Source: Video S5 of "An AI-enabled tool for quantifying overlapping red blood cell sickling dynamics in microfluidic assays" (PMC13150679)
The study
The authors build a deep-learning pipeline that segments, separates and counts healthy and sickled red blood cells in crowded time-lapse videos, and compare it with manual counting at different cell densities and with or without the hemoglobin-modifying drug osivelotor.

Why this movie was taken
It is the drug condition (100% modification level, 1:1 molar ratio of osivelotor to hemoglobin, 1 h); Video 4 is the 0% control. Washed red cells from a homozygous sickle cell disease patient (Patient II) lie in a two-layer PDMS device at 25 °C; gas with 2% O2 and 5% CO2 in the upper channel induces hypoxia. Single-panel brightfield, 60× oil objective, no fluorescent marker or segmentation overlay. Recorded at 4 frames per s; the paper analyses 0 to 120 s, but no clock is printed and the exact span of this file is unsure. The scale bar length is not readable.

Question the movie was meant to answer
Do drug-treated red cells change shape under low oxygen, and if so which cells, when and how many?

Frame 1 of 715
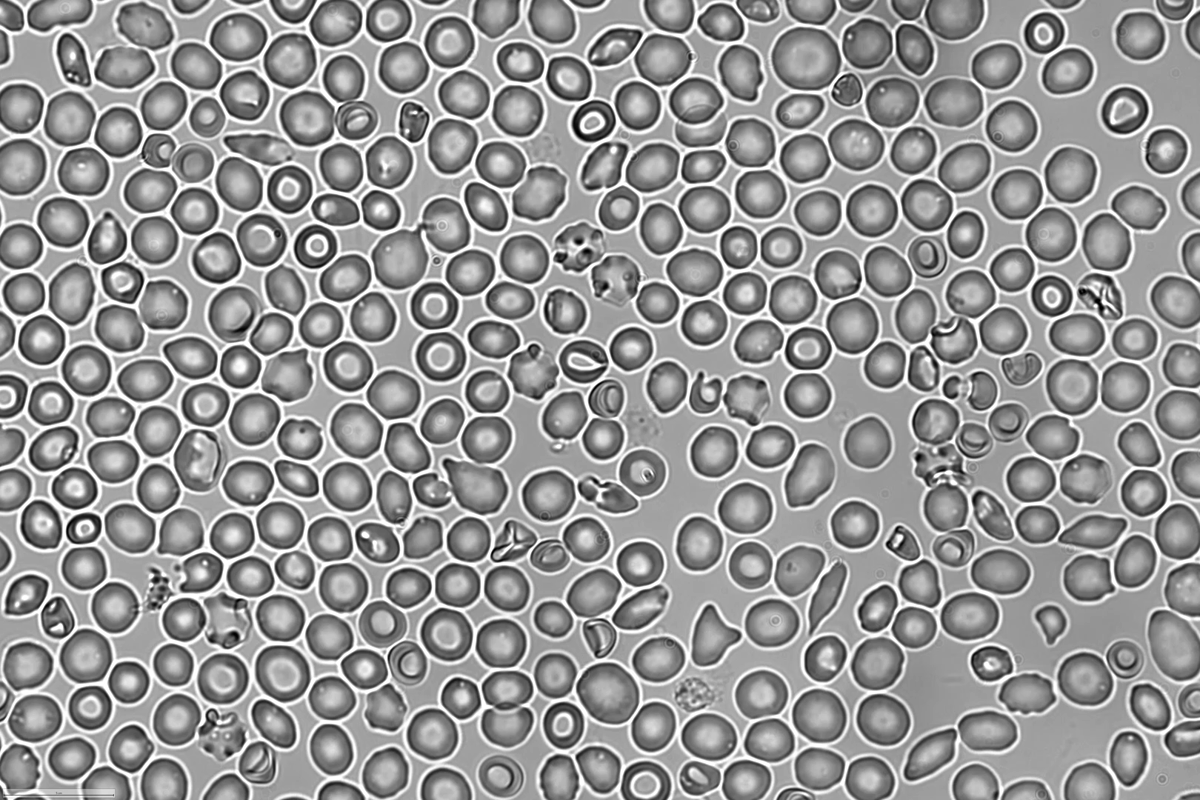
These red cells, from a patient homozygous for the sickle mutation, are membrane bags packed with hemoglobin S and have no nucleus or protein synthesis to help them adapt. Oxygenated HbS stays dissolved and the membrane skeleton holds the cell as a flexible disc. Once oxygen leaves, HbS switches to its T state, and its mutant β-chain valine docks onto neighbouring molecules. The resulting fibres stiffen and distort the cell after a delay that depends steeply on hemoglobin concentration, so dense, dehydrated cells should sickle first. Osivelotor is known to bind hemoglobin and favour the oxygenated R state, leaving fewer molecules able to polymerise. The 2% O2 gas tests whether that protection holds.

For now most cells look unsickled: they are smooth, round to oval, many with the paler centre of a biconcave disc, which argues against extensive polymer, although shape alone cannot exclude a little. A minority are already abnormal. Some are spindle-shaped or pointed, probably irreversibly sickled cells with a remodelled skeleton; others are spiculated, folded or cup-like, and a few are small and dense. Because these shapes are present at the start, they cannot be counted as responses to this hypoxia; only later changes in individual cells can. Local oxygen is not visible here.

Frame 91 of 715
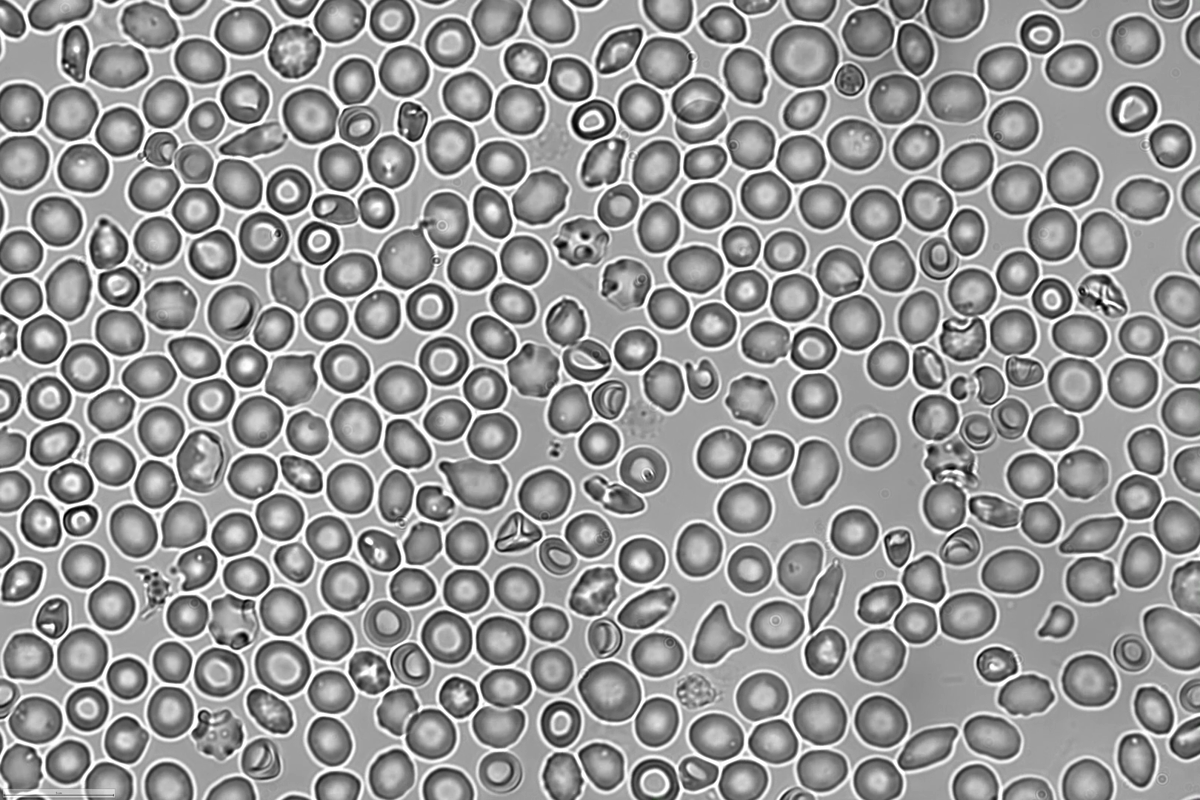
Hemoglobin S has probably begun to polymerise in a few cells. About eight smooth cells, including a large disc, ovals and small cells with a bright centre, have turned mottled or patchy inside. The first three changed between about frames 69 and 77 (17 to 19 s if frames are 4 per second), and the others followed by frame 91. Each switched within a few seconds and stayed in place, so tumbling is an unlikely explanation. All cells jolt together near frame 21, probably as the gas pressure changes; if so, the first cells waited only about 12 to 14 s.

Their outlines remain mostly near-round to oval. Patchy interiors in such cells would fit several fibre domains nucleating at once, rather than one bundle stretching the cell into a sickle; rapid deoxygenation is known to give granular cells (PMC5367819). The silence followed by an abrupt switch fits delayed nucleation.

Immediate neighbours under nearly the same gas remain smooth, so cells probably differ in hemoglobin concentration, HbF or drug occupancy. Several small, dark-rimmed cells have not changed, so apparent density alone does not predict who goes first.

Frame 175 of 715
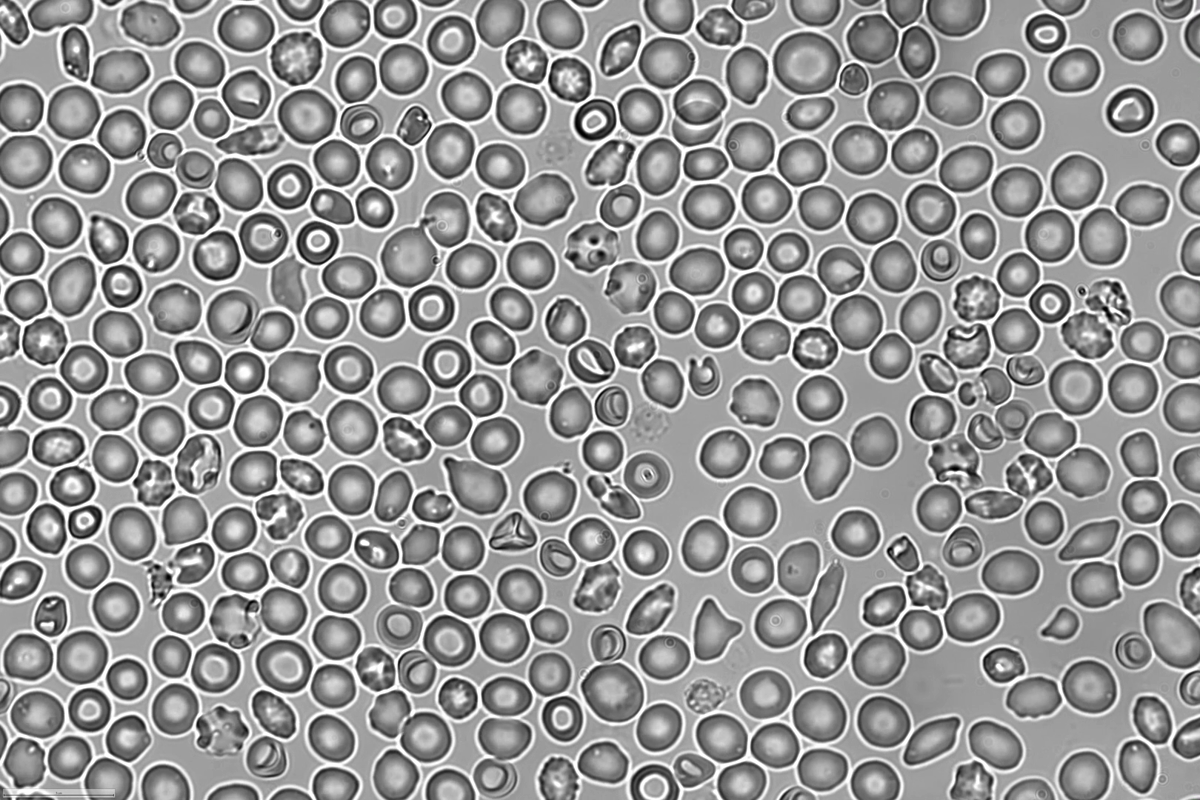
Polymerisation is recruiting cells faster: about twenty more smooth cells have turned mottled in about 21 s (if frames are 4 per second), against about eight before. The followed cells do not revert, as expected if hypoxia persists and the polymer is stable.

In some followed cells a pale or dark patch appears first, then the rim becomes lobed within about 2 to 3 s; in others, mottling and lobing appear almost together. This extends the earlier near-round picture: growing fibre domains are probably now pushing on the membrane skeleton at many points, giving a scalloped cell rather than a crescent. Simple crenation could look similar, but the sudden, cell-by-cell onset with internal mottling favours polymer.

Already abnormal cells respond too: a large folded cell and a spindle-shaped cell became mottled, so a remodelled membrane does not prevent new fibres.

Converts are scattered, often beside smooth neighbours, with no advancing front. Each cell therefore seems to run its own delay, probably set by its hemoglobin concentration, HbF and drug occupancy. Most cells still look smooth, which is compatible with osivelotor protection, but this movie alone cannot show it.

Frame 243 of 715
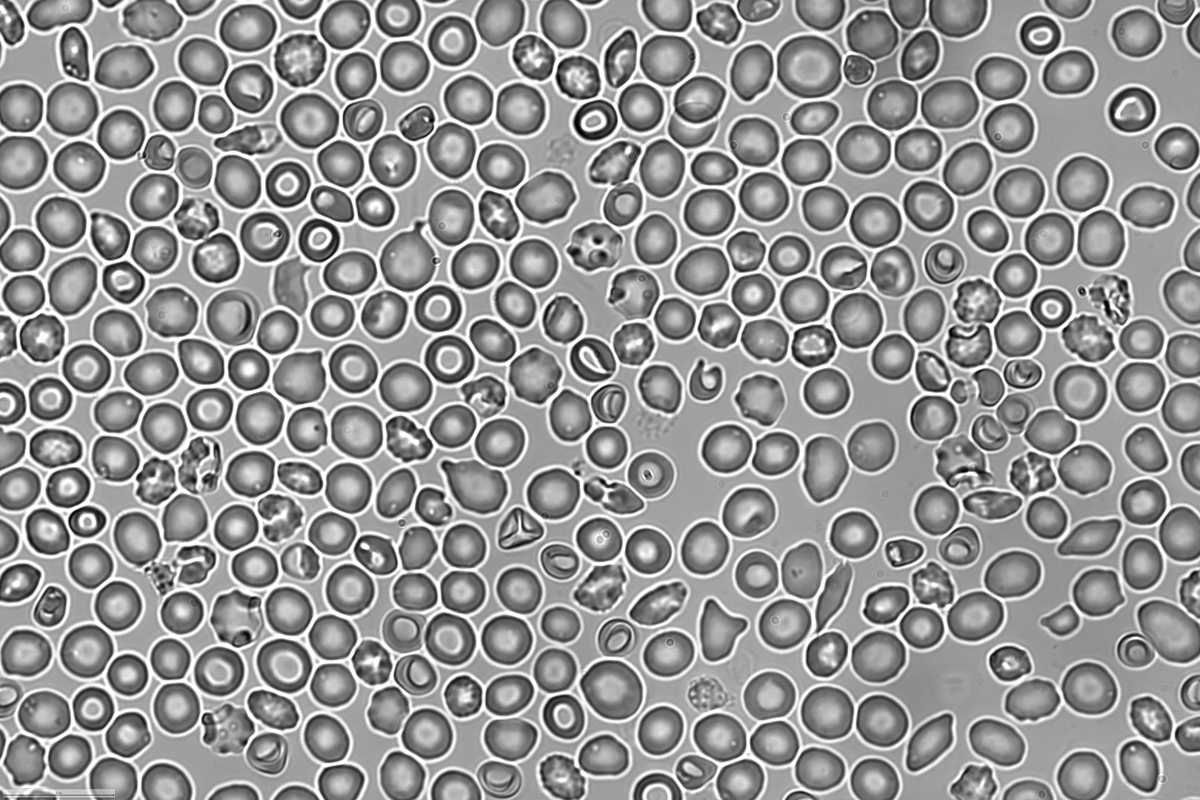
Polymerisation is still recruiting cells, but probably no longer speeding up: about ten previously smooth cells have changed in about 17 s (if frames are 4 per second), against about twenty in the preceding 21 s. The cells with the shortest delays may largely have converted, leaving those with less concentrated HbS, more HbF or more bound drug. The count is too small to call this a plateau.

Several late converts look different inside. A large disc beside the open area, an oval among smooth neighbours and at least one other disc now carry a single off-centre crease or dark patch, which develops over several seconds instead of mottling throughout at once. This could mean fewer fibre domains after slower nucleation, or simply an early stage; a membrane fold cannot be excluded. Another disc collapsed into a lobed, folded shape.

Earlier converts keep their mottling and some deepen their lobes, including a bright-centred cell, so fibres probably keep growing after onset. Most cells remain smooth.

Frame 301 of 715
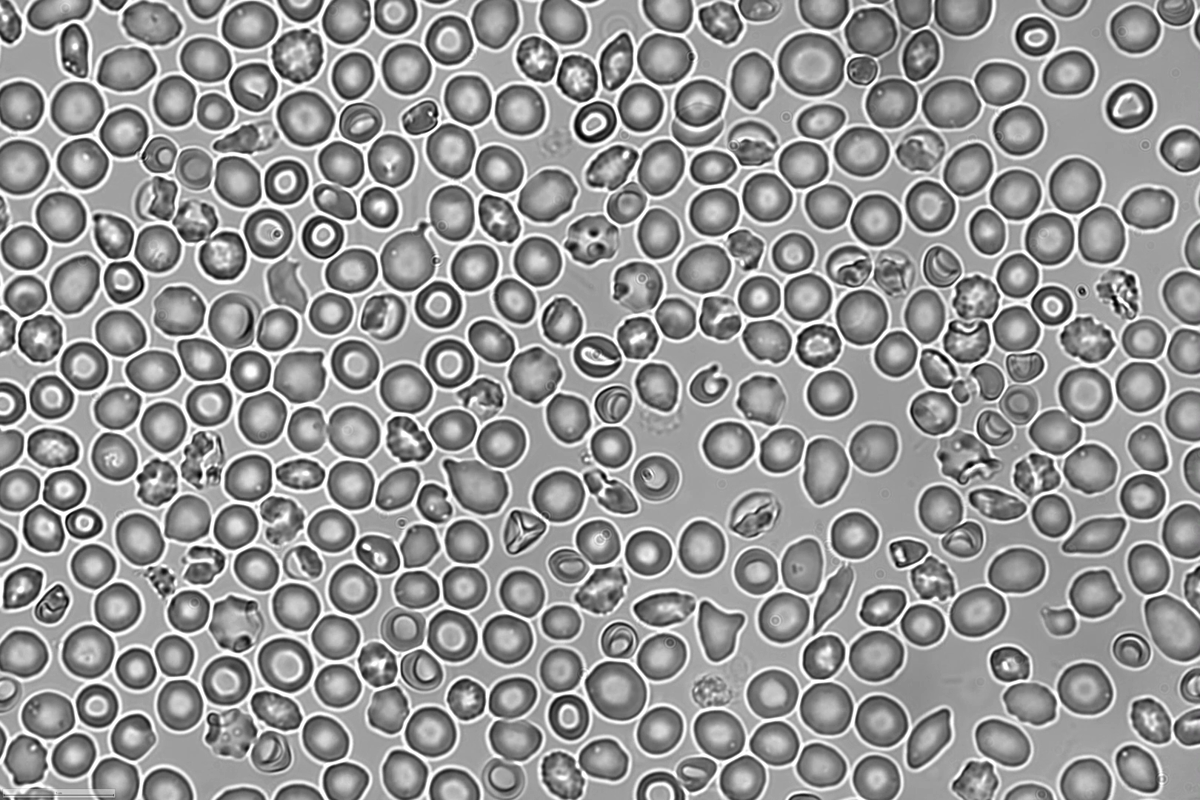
Polymerisation continues to recruit cells, now probably more slowly: about five newly altered cells in roughly 14 s (if frames are 4 per second). The count is small, but the decline fits the shortest-delay cells having already converted. Most cells remain smooth discs.

The large disc beside the open area has gone from one crease to mottling throughout and a narrower outline, so its crease was an early stage rather than a stable fold. The oval among smooth neighbours has also progressed, but its dense patch still occupies one side. A single fibre domain probably dominates there.

The pace differs between cells. One disc gained a pale patch, then a notch, then folded within about 5 s. Another has stayed round with mottling across its whole centre since the previous interval, longer than the 2 to 3 s lag seen earlier; it probably holds less polymer, perhaps because more drug or HbF limits fibre growth. Two other round cells carry only a small cluster of specks that moved in from the rim across the cell face. That is likelier to be attached particles or vesicles on a turning cell, so I do not count them. Some small cup-shaped and pointed cells also only appear to turn.

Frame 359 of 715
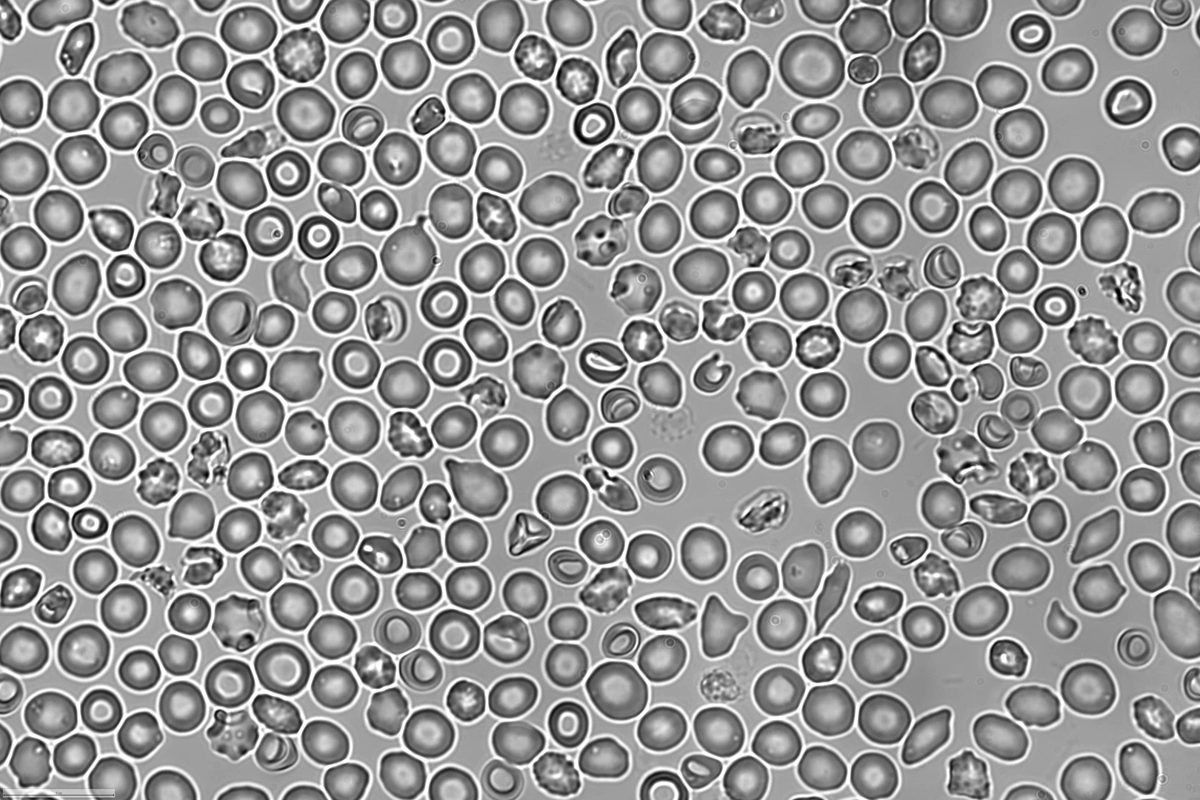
Polymerisation is now mainly remodelling cells that have already converted. I can make out only two or three new converts in roughly 14 s (if frames are 4 per second), against about five in the preceding, similar interval. A smooth disc in the crowded region gained a pale crease, and a small grey cell in the central cluster became mottled. Counts this small cannot establish a plateau, but they fit a shrinking pool of cells able to nucleate quickly.

Among earlier converts, one mottled cell drew into a star shape, a neighbour of the new central convert became deeply notched, and the large disc beside the open area narrowed and folded further. Growing fibres are probably still loading the membrane skeleton well after onset.

By contrast, one broadly mottled cell remains round, so mottling does not always lead quickly to lobing; limited polymer is likely there. The two cells with localised specks also stay round, but their specks keep shifting over the face while the rest of the cell stays smooth, as surface particles or vesicles would. Most cells remain smooth.

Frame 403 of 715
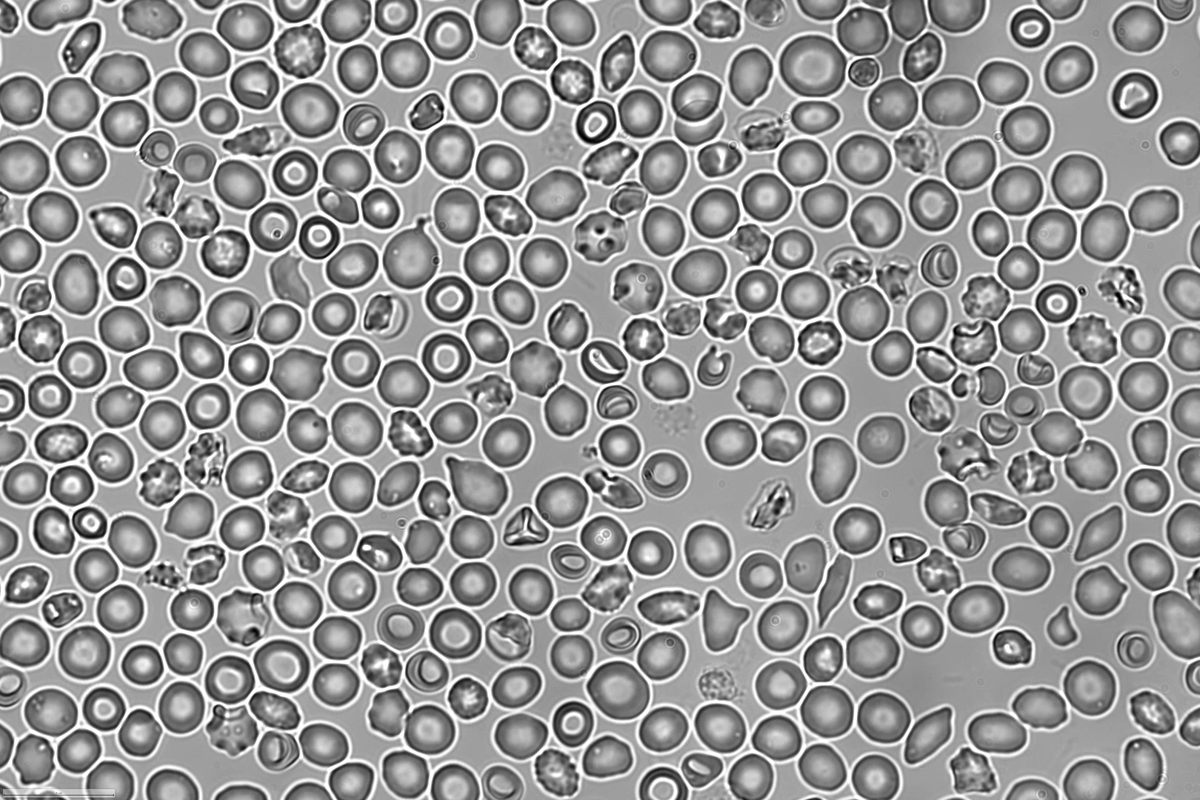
Polymerisation is still starting in the odd cell, but slowly. I count two clear new converts in about 11 s (if frames are 4 per second), close to the two or three in the previous 14 s, so recruitment has settled at a low rate rather than stopped. Both were smooth: a disc beside the open area and an oval in the crowded upper part of the field. Each now has an uneven crease with a pale patch but keeps most of its outline, as other late converts did at first. A third disc is just beginning to show a dark patch on one side. Few nucleation sites are likely, though a membrane fold remains possible in these cells.

A lower disc that already carried a pale crease is now mottled more widely, which favours spreading fibres over a static fold.

On the crowded side, the broadly mottled round cell is unchanged, so its state is lasting and probably reflects limited polymer. In a neighbouring round cell the localised specks are instead sliding toward the rim, as a particle or vesicle on a turning cell would. Most cells stay smooth, whether protected by drug, HbF or dilute hemoglobin, or simply still within a long delay.

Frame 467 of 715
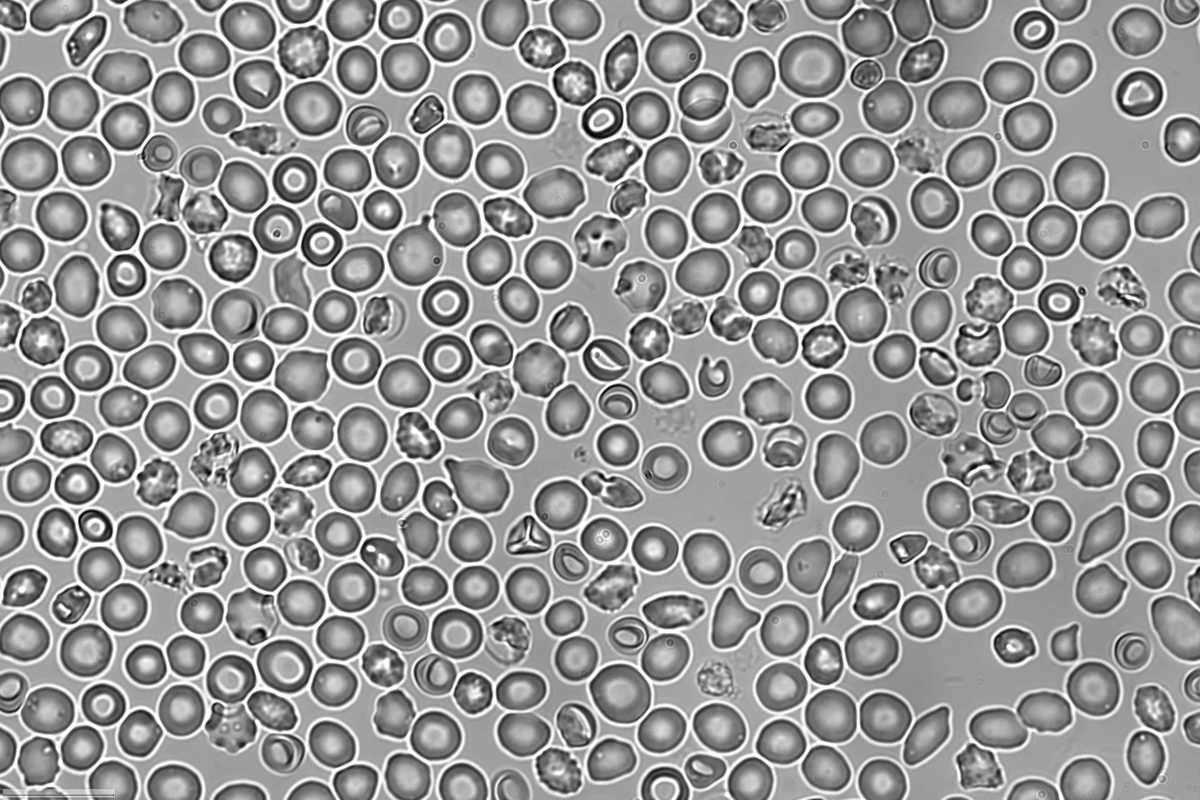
Polymerisation keeps recruiting at a low rate that has not fallen further: about four clear converts in 16 s (if frames are 4 per second), with one or two faint ones. A smooth disc among smooth neighbours in the crowded upper region drew into a dense, creased body against a pale crescent. A dark-rimmed, pale-centred cell low in the field first lost its round centre, then became creased and patchy. A disc and an oval in the middle of the field each gained an uneven pale-and-dark patch. So even after a delay of more than 100 s some protected-looking cells still nucleate.

Both converts from the previous interval have progressed. The upper oval is now mottled with an uneven rim, and the disc beside the open area carries a broader, darker fold. A static membrane fold is now less likely, and fibres have probably spread from few nucleation sites.

In the crowded side region, one round cell's specks reached its rim and vanished, leaving the cell smooth. Fibre melting is unlikely under continued hypoxia, so an attached particle or vesicle is the better guess. More broadly mottled cells have not reverted, and most cells remain smooth.

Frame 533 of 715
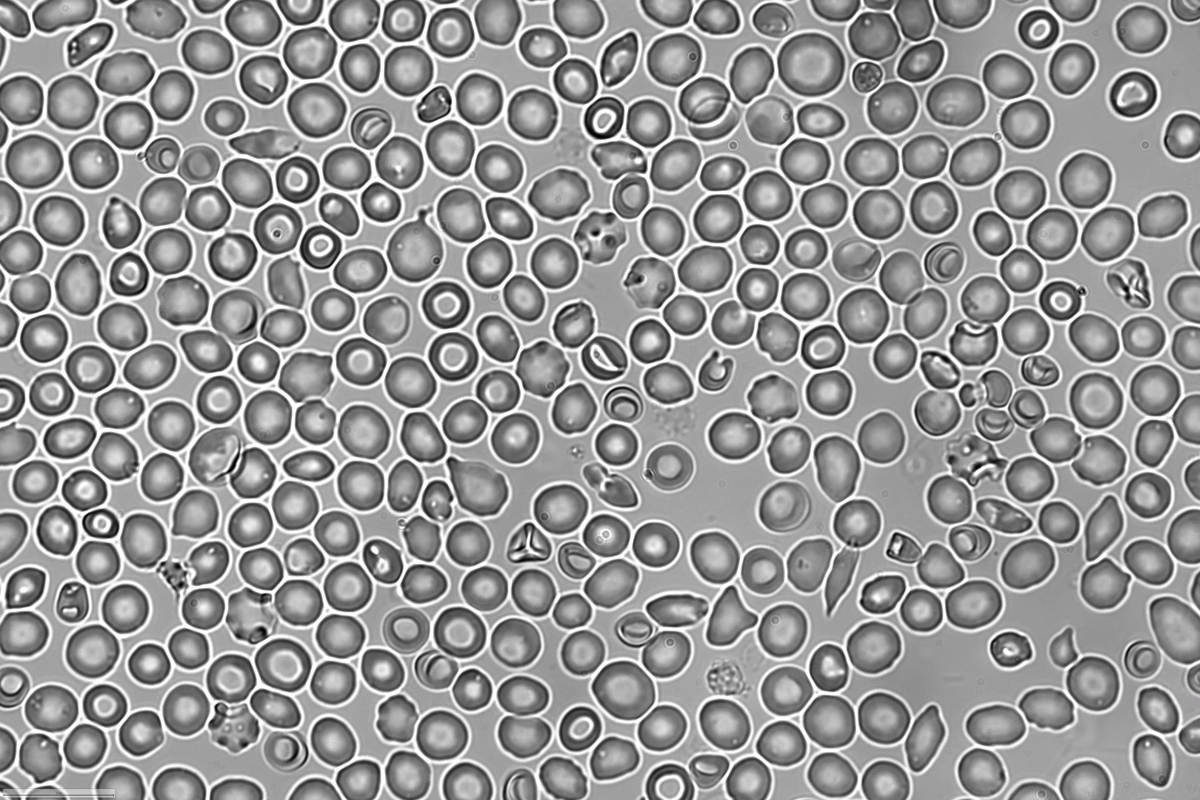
Hemoglobin S fibres are now probably melting, and most converted cells are recovering their smooth shape. Until about frame 500 mottling is undiminished, and a few late converts even deepen their creases. It then softens near frame 507 and is gone from most converts by about frame 519, some 3 to 4 s later if frames are 4 per second. Oxygen has probably been restored: bound osivelotor alone would not explain so sudden a field-wide reversal. A brief jolt of all cells at frame 467, roughly opposite to the one near frame 21, probably marks the gas change about 10 s before melting.

Onset was scattered over more than a minute, but recovery is nearly synchronous. Fibres need no nucleation delay to dissolve, so reoxygenated molecules can leave the polymer at once; unsickling is known to be faster than sickling (PMC5367819). A shrunken, crescent-backed cell re-expanded into a disc, showing that its membrane skeleton kept its elasticity. One crumpled cell unfolded later and retains a trace of a fold.

This reversal strengthens the polymer reading of mottling and late creases over crenation or fixed folds. Two folded cells lost their new mottling but returned to their original folds. Spindle-shaped and some spiculated cells persist too, probably because their membranes were already remodelled.

